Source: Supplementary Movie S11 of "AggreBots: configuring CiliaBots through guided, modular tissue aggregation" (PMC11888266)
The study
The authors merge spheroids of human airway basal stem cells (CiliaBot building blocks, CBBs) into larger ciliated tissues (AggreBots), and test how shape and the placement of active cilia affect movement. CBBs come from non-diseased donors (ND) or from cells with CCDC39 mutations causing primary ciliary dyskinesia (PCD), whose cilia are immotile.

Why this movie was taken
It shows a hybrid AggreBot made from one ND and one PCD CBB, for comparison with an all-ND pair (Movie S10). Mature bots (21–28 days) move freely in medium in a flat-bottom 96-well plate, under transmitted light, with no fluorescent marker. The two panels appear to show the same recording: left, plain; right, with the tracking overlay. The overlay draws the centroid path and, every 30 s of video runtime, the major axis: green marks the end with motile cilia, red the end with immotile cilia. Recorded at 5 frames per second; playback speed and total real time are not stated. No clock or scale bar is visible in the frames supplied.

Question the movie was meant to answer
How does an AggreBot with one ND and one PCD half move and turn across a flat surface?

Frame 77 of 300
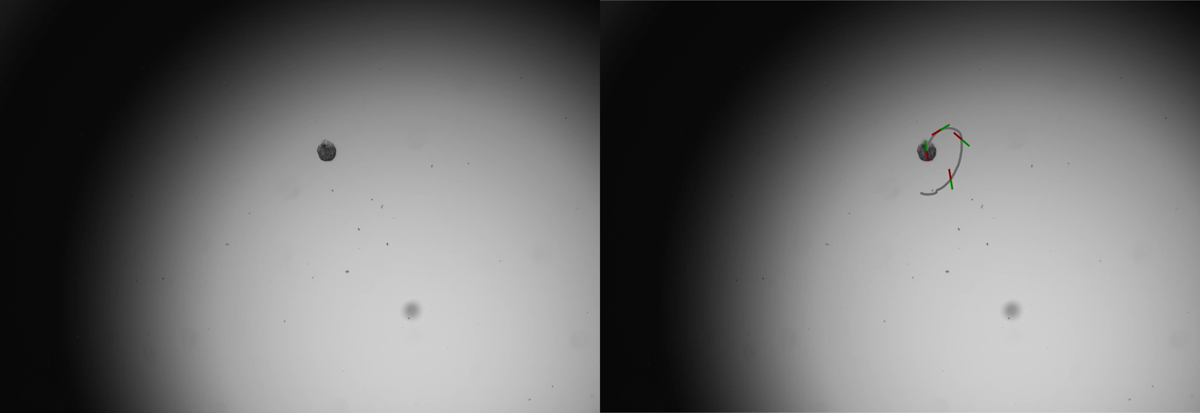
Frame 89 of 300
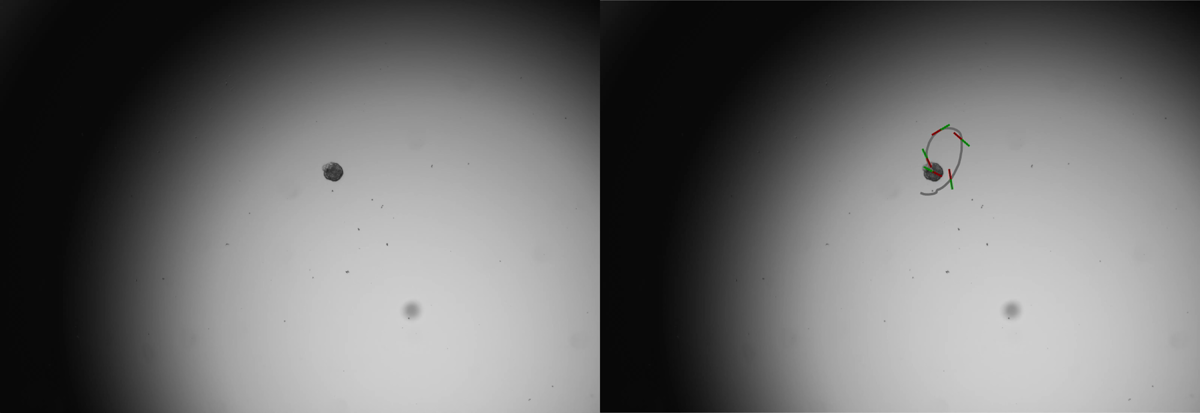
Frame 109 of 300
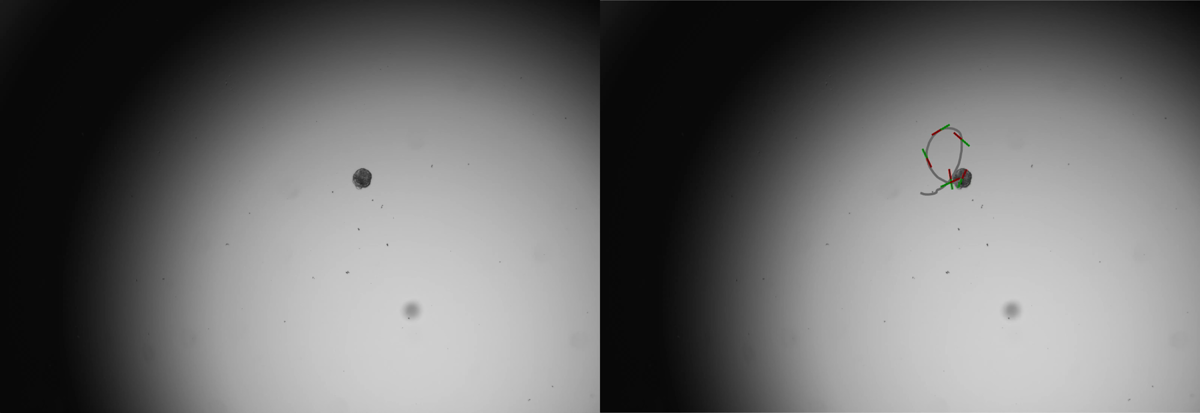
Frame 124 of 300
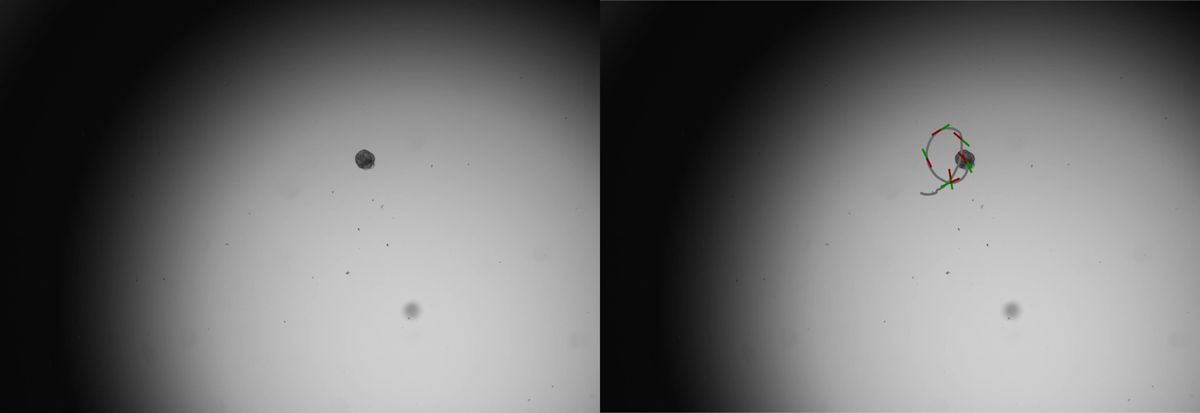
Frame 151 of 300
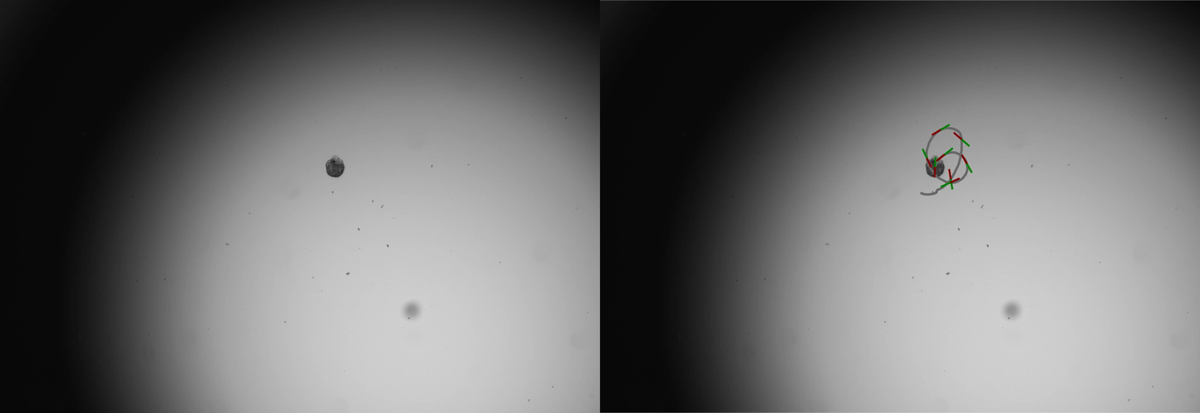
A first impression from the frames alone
Slip angle, speed and loop drift all fit one constant-speed circler carried by a weak steady push. Seen (notes and contact sheets): speed varies by about 15% either side of its mean once per turn, the loops drift at roughly an eighth of swimming speed, and the angle of the PCD end inside the curve cycles between about 12-15 and 30 degrees. Simple kinematics: a push of about 0.15 of swimming speed should swing the travel direction by about 8-9 degrees either way, close to the observed angle cycle. The phase also fits: the angle is larger on the loop bottoms (about 109, 181, 253) and smaller on the tops (about 137-151, 224, 295), as a push along the drift direction predicts. Ciliary speed that merely varied with heading would produce less drift (about half the speed amplitude if spin were constant) and no slip cycle. Inference: ciliary drive may be nearly constant, with most of the variation imposed from outside. A current and a sloping floor remain indistinguishable.

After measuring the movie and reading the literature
Looping tissue robots drift as if gently pushed
The looping path of a half-paralysed ciliated tissue robot is well described by nearly constant swimming plus a weak push in a slowly changing dish direction, and an all-healthy robot shows the same thing, but the movies do not show where the push comes from.

This tissue robot, half with beating and half with paralysed cilia, swims in drifting loops. Are the changes of speed and slip within each loop made by its cilia, or laid on top by something else? The experiments that would name the source, such as rotating the plate or viewing from the side, are absent, so the cause stays untested.

The pattern is real. I re-tracked the plain panel and took body angle from tissue texture, since the outline is nearly round. From frame 51, speed varies by about 14% and slip by about 6 degrees either way, once per turn. One vector fixed in the dish, 12% of swimming speed, halves the residual (0.212 to 0.105); heading-dependent speed reaches 0.154. The vector is larger than in all 2,000 randomised versions of the data, but the test meant to separate the two ideas is only borderline (p = 0.051), and on held-out turns the push wins narrowly (3 of 3). The noisier overlay and cap angles do not recover it well.

"Steady" is too strong. The vector falls from 0.28 to about 0.17 px/frame and turns by 40 degrees over three turns; spin also cycles. Before frame 43 the bot rolled and the fit points nearly the other way.

The vector beats heading-dependent speed in 4 of 5 moving bots: S11, the hybrid triangle S13, the all-healthy pair S10, and S2. The chiral diamond S15 goes against it. One all-healthy pair is enough to show that a paralysed half is not required.

What pushes is open. In S11, 11 of 30 specks creep roughly with the push while 17 stay still. But they creep at least seven times slower than the push and do not weaken with it; in S13 they mostly go another way, and in S6 a paralysed spheroid stays still, or stuck, while specks move. One tilt shared by all recordings does not fit the differing directions. A leaning spin axis would give the same vector from the cilia themselves, as in simulated helical swimmers, but my two tests of lean failed: one was shading, the other inconclusive. "Imposed from outside" is thus not established.

The paper plots this path (Fig. 5A-ii) and names the progressing spiral, but reports only averages; the published version adds a linear-tendency measure. What is left is a modest new case: splitting real AggreBot loops into swimming and drift, which averaged speed and curvature mix.

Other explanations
1. Background current (about 30%). For: S11 specks creep roughly with the push; near a floor a large bot could meet faster fluid than small specks (established principle, unmeasured). Against: S13 directions differ, S6 passive spheroid is not carried (it may be stuck), S11 specks keep their speed (e.g. 0.028, 0.030, 0.027) while the push falls.

2. Sloping floor (about 15%). Against a slope common to all recordings: directions 54, -52, -10, -56, -171 deg with the same optical blemish at the same pixel. A slope local to a well remains possible. Not measured.

3. Self-generated drift from a leaning spin axis, i.e. a helix seen obliquely (about 40%, inference). For: the bot rolls early (cap hidden about frames 25-43), spin cycles once per turn, the vector weakens and turns afterwards, directions vary between bots. Against: both direct tests failed. Cap protrusion was matched by the non-cap rim, so it is shading; texture flow against silhouette was null in S11 (0.0016, sd 0.0034) and S2, and not along a consistent angle in S13 and S10.

4. Cilia speed varying with heading (about 10-15% in S11). Against: no slip cycle, two equal frequencies. For: held-out error nearly as good in S11; fits S15 better in sample; ratio test only p = 0.051.

5. Slow random speed changes that happen to match the turn period: vector amplitude p < 0.001 in S11, S13, S2 and about 0.03 in S10, S15. Only three turns in S11.

6. Tracking artefact (under 5%): robust to threshold.

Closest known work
Nearest: PMC12467051 (published Sci Adv version; opened, keyword passages). Same system and the same "progressing spiral" description, plus a linear-tendency metric; no drift-vector, tilt or current analysis in the passages returned.
PMC11888266 (source; opened): same path, run averages only.
PMC10811512 (Anthrobots; opened, keyword passages): classes by straightness and gyration, including circular; no dish-frame decomposition in the passages read.
PMC8187229 (simulated multi-ciliated swimmer; opened, keyword passages): constant spin and swimming give helices with steady axial travel, the kinematics of rival 3, but simulated and away from a floor.
PMC12910435 and PMC9135748 (abstract openings only, not opened): gravity with walls, and external flow, reshape other swimmers' paths.
Left as new: splitting measured AggreBot loops into a near-constant body velocity and a bot-specific dish-frame vector. Circle plus constant vector giving trochoids is established knowledge.

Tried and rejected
- Overlay axis and pale-cap direction as body axis: the vector then barely reduces the residual (0.40 to 0.35; 0.37 to 0.35), and the cap gives a different direction (-81 deg). The result therefore depends on the texture angle, which has its own slow error: direct matches between distant frames differ by about 6-10 deg from the accumulated angle, absorbed as trend.
- Cap protrusion as evidence of a leaning axis: lab-locked at -118 to -135 deg, but the non-cap rim has equal amplitude near -110 deg, opposite the 73 deg illumination gradient. Rejected as shading.
- Texture flow against silhouette: inconclusive, no positive control.
- Stage drift: excluded by static specks.
- One tilted stage for all movies: directions disagree.
- Ratio test as decisive: surrogates make it borderline or not significant.
- Real units: not derived, playback speed of S11 not stated; per-frame speeds are not compared between movies in absolute terms.

